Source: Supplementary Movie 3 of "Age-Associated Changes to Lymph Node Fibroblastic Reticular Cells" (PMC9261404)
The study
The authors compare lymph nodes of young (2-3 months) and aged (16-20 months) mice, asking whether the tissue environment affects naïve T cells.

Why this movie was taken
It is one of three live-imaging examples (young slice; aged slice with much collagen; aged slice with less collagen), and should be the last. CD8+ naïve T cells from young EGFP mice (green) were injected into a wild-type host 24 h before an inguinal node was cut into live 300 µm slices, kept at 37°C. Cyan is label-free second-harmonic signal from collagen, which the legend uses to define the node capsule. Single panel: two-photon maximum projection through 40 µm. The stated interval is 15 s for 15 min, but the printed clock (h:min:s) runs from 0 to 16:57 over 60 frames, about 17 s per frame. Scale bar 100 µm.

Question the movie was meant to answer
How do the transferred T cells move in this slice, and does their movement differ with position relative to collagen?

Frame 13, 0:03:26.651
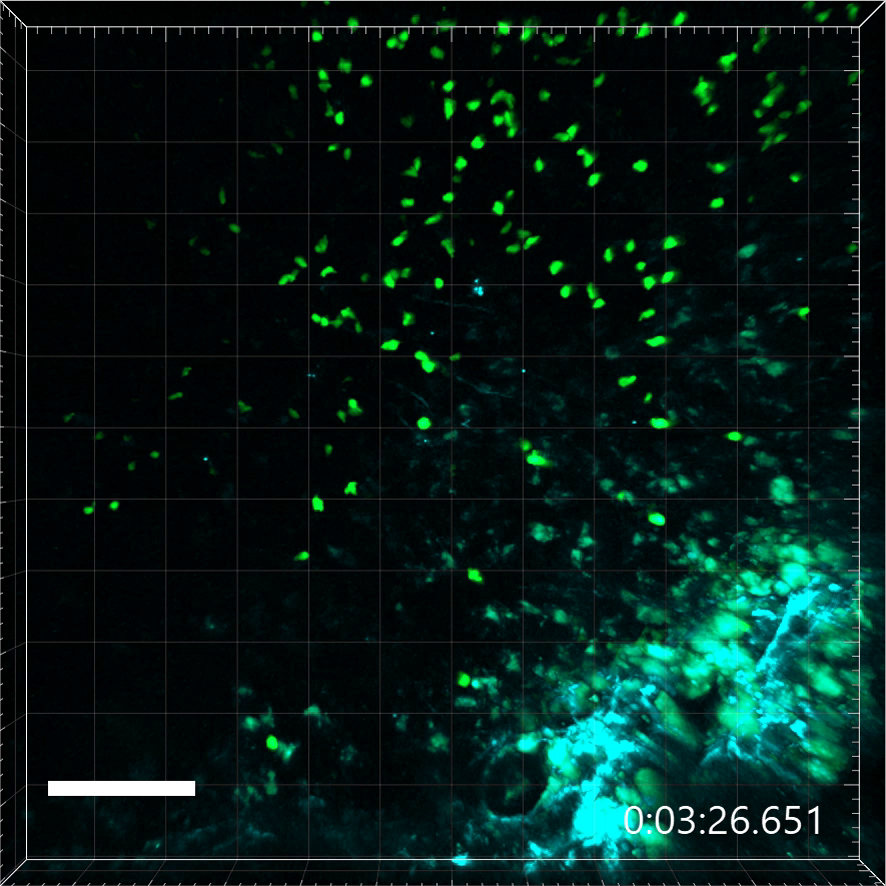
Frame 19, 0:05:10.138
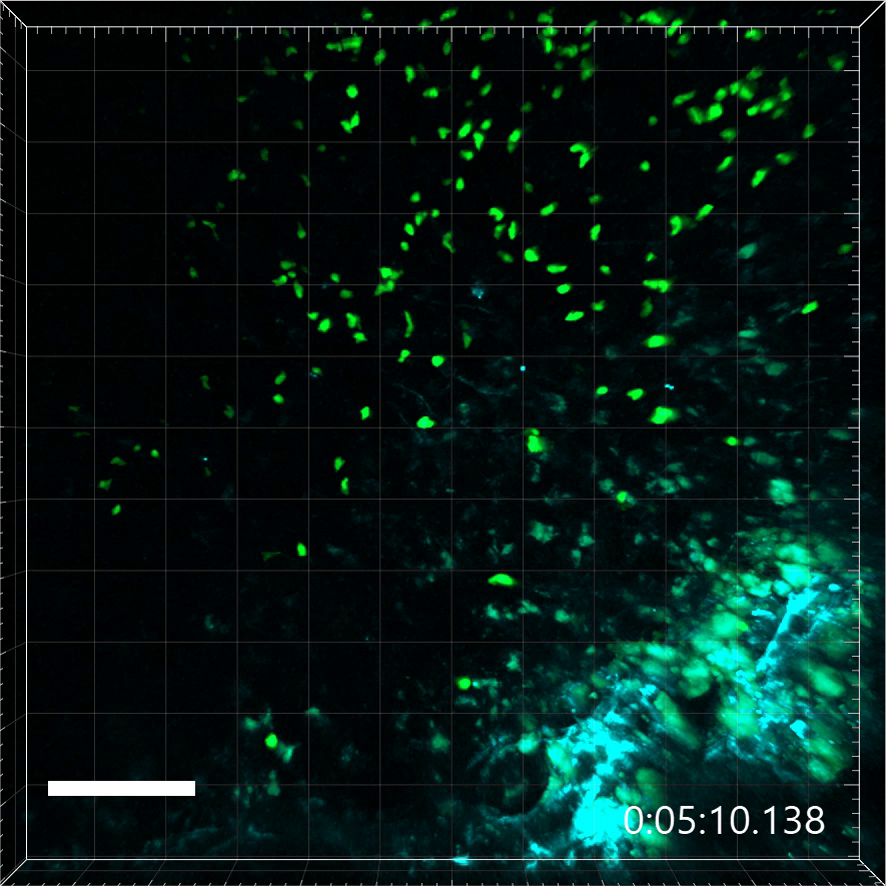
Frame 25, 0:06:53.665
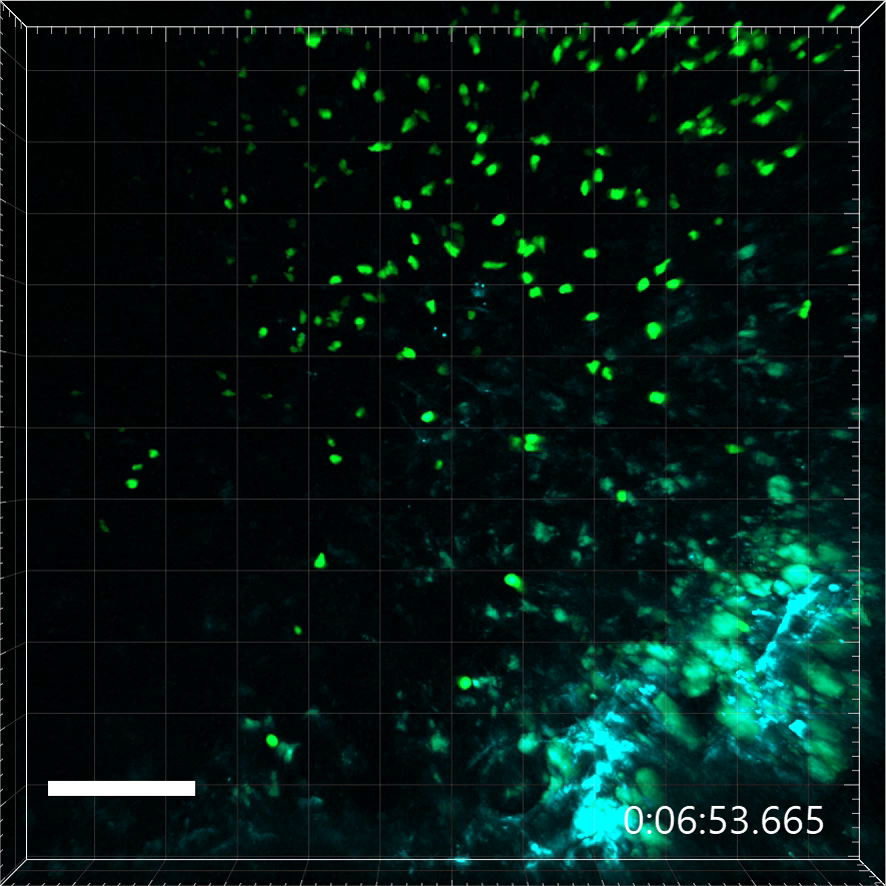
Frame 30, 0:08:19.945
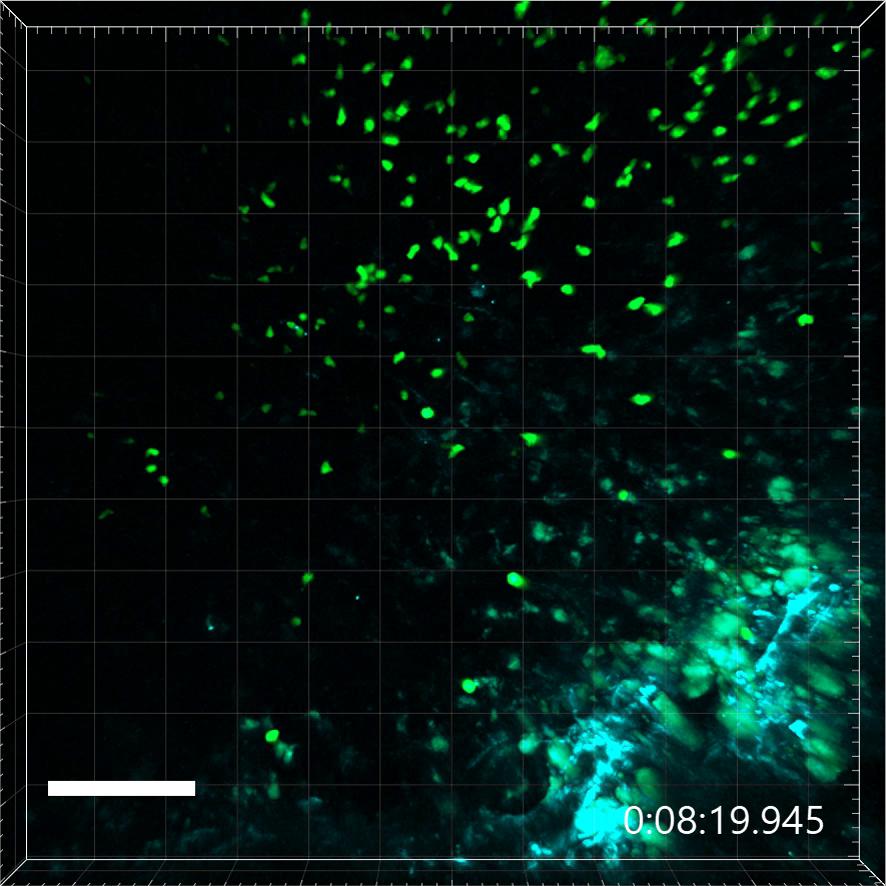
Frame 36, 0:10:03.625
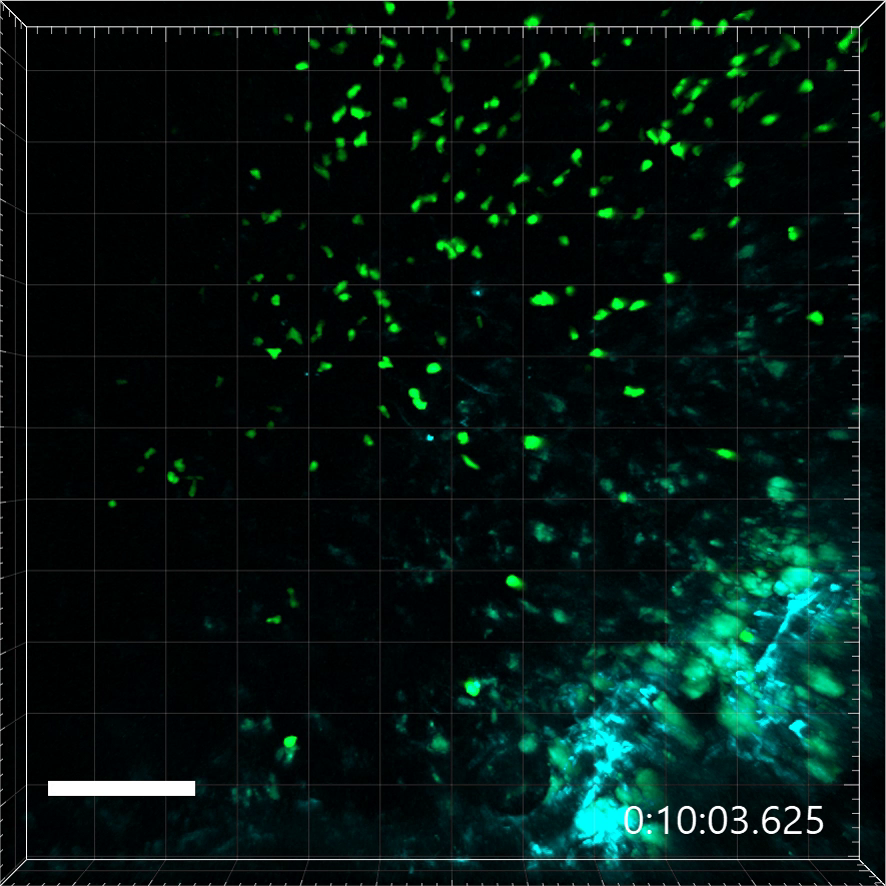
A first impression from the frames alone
EGFP cells outside the T cell zone also look slow or local where there is little collagen. Seen: one EGFP cell that has left the T cell zone can probably be followed from about 5:10 to 15:00. It creeps roughly 50 µm, about 5 µm/min by eye, on a fairly steady path outward. The few cells farther out also stay in one neighbourhood. Known: T cells are slower where CCR7 ligands are scarce, for example in follicles. Inference: slow movement may follow leaving the reticular and chemokine environment rather than touching collagen. Distance from collagen and distance from the T cell zone are confounded in the notes' near/far comparison, and this tissue is the internal control that could separate them.

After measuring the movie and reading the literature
T cells near zone edge stay fast
In one slice of an old mouse's lymph node, T cells that strayed into the dark, collagen-poor tissue were not measurably slower as a group than those in the T cell zone, though too few went more than 75 µm out to be sure there; the clearly slow cells were on the opposite, collagen-side flank.

Tests that would decide this and cannot be run here come first: depth, tissue markers and repeat slices are missing. One test that could be run, speed more than 75 µm outside the T cell zone, is inconclusive.

The first reader asked whether T cells slow simply because they leave the zone, even where collagen is scarce. The cell behind the idea is real: a single EGFP cell leaves the lower edge, followed in 40 of 40 frames, distinct from a second cell beneath it. But its path speed is 10 µm/min, as in the core; the reader's 5 µm/min is its net outward rate. It does decelerate below 5 µm/min while dimming. Few core cells do so, yet this is one cell that may be leaving the imaged depth.

As a group, cells in the dark tissue are not slower. Joined into probable cells, 27 outside have a median of 11.4 µm/min and 183 in the core 10.6; 3 of 27 and 20 of 183 are below 7. Fragments agree (31 and 256, p=0.74), and five of six settings show no difference while one makes outside cells faster. Isolated core cells are not faster. In the young slice, sparse regions are not slower.

The limits matter. About half of the outside fragments lie within 25 µm of the edge. Beyond 75 µm, 10 probable cells have a median of 8.3, 3 are slow, and the interval (-4.7 to 2.5) allows real slowing. Several finer cuts also lean slower, including frames 37-48 and bright cells. Some far-left cells stay put; others travel up to 97 µm.

The same method finds slowness on the opposite flank, toward the collagen: 15 of 27 probable cells below 7 µm/min. Across the field, collagen distance explains speed better than zone distance, but within the flank they cannot be separated. None of the 15 slow flank fragments lies within 12 µm of dense second harmonic, so contact with visible collagen is not the obvious reason. A medullary or sinus-like region is my inference; LPA, a stromal motility signal, is scarce in medulla, but nothing here tests it. Depth and thin fibres remain possible.

Fig 1B is this movie and appears to plot this cell. The paper reports high speed here and slower cells within 12 µm of collagen, without separating zone position in what I read. Conclusion: a real track, and a generalisation not supported near the zone and undecided far from it.

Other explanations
1. Leaving the reticular/CCR7-ligand environment slows cells (first reader). For: the named cell decelerates; only 2% of 47 long core tracks end at 0.48 or less of their starting speed (thirds; the cell's 0.30 uses narrower windows); beyond 75 µm the median is 8.3 and 3 of 10 are slow. Against: no group difference, no trend with distance inside the poor tissue (rho -0.14, p=0.44), fast cells beyond 100 µm. About 20%, mostly for a far-out version.
2. Tracker bias hides a faster core. Against: isolated core 9.8, isolated poor 10.8. About 5%.
3. Depth or surface damage slows the flank cells. For: they look bigger (59 against 45 µm2). Against: bigger core cells are slightly faster (rho 0.17) and big flank cells stay slow. Not excluded.
4. Collagen contact slows the flank cells. Against: median 120 µm from dense second harmonic, 0 of 15 slow fragments within 12 µm; and at permissive thresholds all cells within 12 µm have median 9.4-9.5 (n=23, 32). But autofluorescence shares these colours and thin fibres may be missed.
5. Slice deterioration. Against: core speed steady, 9.7-10.8.

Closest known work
PMC9261404, opened: same movie. Same: high speed in this slice, slower cells near collagen. Differs: does not ask whether zone position explains it. 
PMC4865483, opened: review; paracortical speed above 10 µm/min; 20-35% less migration without CCR7 or its ligands. Concerns the paracortex. 
PMC4755752, opened: naive T cells 10-15 µm/min; FRC-derived LPA promotes motility, and the main extracellular LPA species are only marginal in the medulla. It makes a slow medullary flank plausible; it does not test it here. 
PMC2137907 could not be opened and is not used.
Left as new: only a one-slice control comparison with a null result.

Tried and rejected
First collagen mask empty, rebuilt. My earlier wording 'refuted' is withdrawn: data beyond 75 µm are too few.
Results against my reading: pooled steps 9.5 in poor tissue and 10.3 in core; frames 37-48, 6.3 and 10.8; bright cells 7.6 and 9.9; 75-100 µm band 7.2. Time-weighted means 10.0 and 10.3, and 8.5 beyond 75 µm. Displacement at 3.4 and 4.6 min 18.8 and 24.8, core 21.0 and 26.5; strictest detection 9.1 and 10.4, CI -3.0 to 3.7. Slow share beyond 25 µm 4 of 16 fragments, core 12%.
Young-slice tracks within 100 µm of collagen (1.6-2.3 µm/min, n=30) may be host autofluorescent cells: not used. Autofluorescent 'tracks' contain linking jumps: no clean noise floor.

